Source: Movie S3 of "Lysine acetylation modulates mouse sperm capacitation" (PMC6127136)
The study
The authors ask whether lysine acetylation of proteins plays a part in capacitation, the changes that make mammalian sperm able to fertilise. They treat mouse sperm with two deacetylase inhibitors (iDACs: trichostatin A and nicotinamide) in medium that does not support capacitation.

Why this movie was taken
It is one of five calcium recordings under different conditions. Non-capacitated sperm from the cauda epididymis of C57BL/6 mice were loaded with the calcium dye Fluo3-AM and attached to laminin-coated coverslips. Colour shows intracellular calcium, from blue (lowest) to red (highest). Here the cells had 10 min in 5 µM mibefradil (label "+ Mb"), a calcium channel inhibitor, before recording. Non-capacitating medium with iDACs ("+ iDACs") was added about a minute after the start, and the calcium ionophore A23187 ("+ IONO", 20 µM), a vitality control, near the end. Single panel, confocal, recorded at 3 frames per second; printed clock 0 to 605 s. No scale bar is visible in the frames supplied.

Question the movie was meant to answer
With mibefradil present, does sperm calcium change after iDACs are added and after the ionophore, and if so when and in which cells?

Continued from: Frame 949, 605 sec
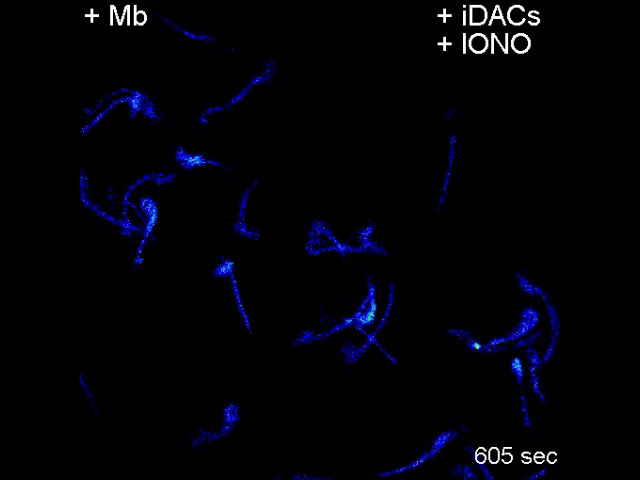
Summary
Sperm keep cytosolic calcium low by pumping and exchanging it out. In other work, capacitation opens entry routes, chiefly CatSper in the flagellum, and A23187 bypasses channels altogether. Here cauda sperm began with low Fluo-3 in mibefradil. From about 55 s, when the inhibitors were added, to 462 s, no shared rise spread through heads or flagella; outside the few brightest cells, summed Fluo-3 only drifted up about 1.5-fold. Two neighbouring cells, one in view from 146 s, brightened repeatedly, but mostly as their heads narrowed and with reversals within seconds (413–437 s). Rolling of the flat head explains this better than sustained entry, though brief oscillations remain possible.

After the ionophore label at 462 s, the sperm responded together. Summed Fluo-3 outside the brightest cells was 1.4 times its earlier level at 481 s, 2.2 times at 494 s, and level at about 4.4 times from 575 s. Flagella appeared along much of their length, and heads already in view brightened, typically about twofold. Movement slackened, but some flagella still beat at the end.

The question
With mibefradil present, calcium did not rise in any lasting, population-wide way after the inhibitors. The two variable cells did not respond together or persistently. After the ionophore it rose in most cells, from about 15 s after the label, reaching a plateau within two minutes; the two brighter neighbours, the bright cell beside the lower right cluster and the curved flagellum in the right half did not clearly rise. The positive control therefore worked, though more weakly per cell than in the vehicle recording.

In the paper's matching recording without mibefradil, the same inhibitors raised summed Fluo-3 about threefold, starting roughly 2 min after addition, and median cell brightness doubled. Vehicle alone gave no rise before the ionophore. The absence here thus fits mibefradil blocking the entry. It is one recording per condition, with different cells and dye loading, and mibefradil acts on T-type channels and CatSper (PMC13299526 calls it a proven CatSper antagonist), so the channel cannot be named.

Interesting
Ionophore-treated sperm kept moving while their calcium climbed. Other mouse work reports a fast rise with complete loss of motility (PMC5024339). Slowing here may have been incomplete because the rise was modest, or because recording stopped after 143 s. Confidence is moderate; longer recording with faster imaging would test it. Flagella settling into focus as cells slowed probably adds to the apparent rise; a ratiometric dye would separate the two.

A compact bright spot persisted in the lower right cluster for most of the recording, latterly between a faint head-like patch and a flagellum. That position suggests the neck, so a retained cytoplasmic droplet or a calcium store is likelier than an edge-on head. Confidence is low; DNA and midpiece stains with a calcium-insensitive dye would identify it.

A sperm crossed from the lower central cluster past the inner neighbour at 444–481 s with dim Fluo-3, its flagellum trailing when visible, then stayed and brightened after the ionophore. It was probably swimming, suggesting that motility here does not need high calcium. Confidence is moderate, because flow could carry it; tracking beads alongside would test this.

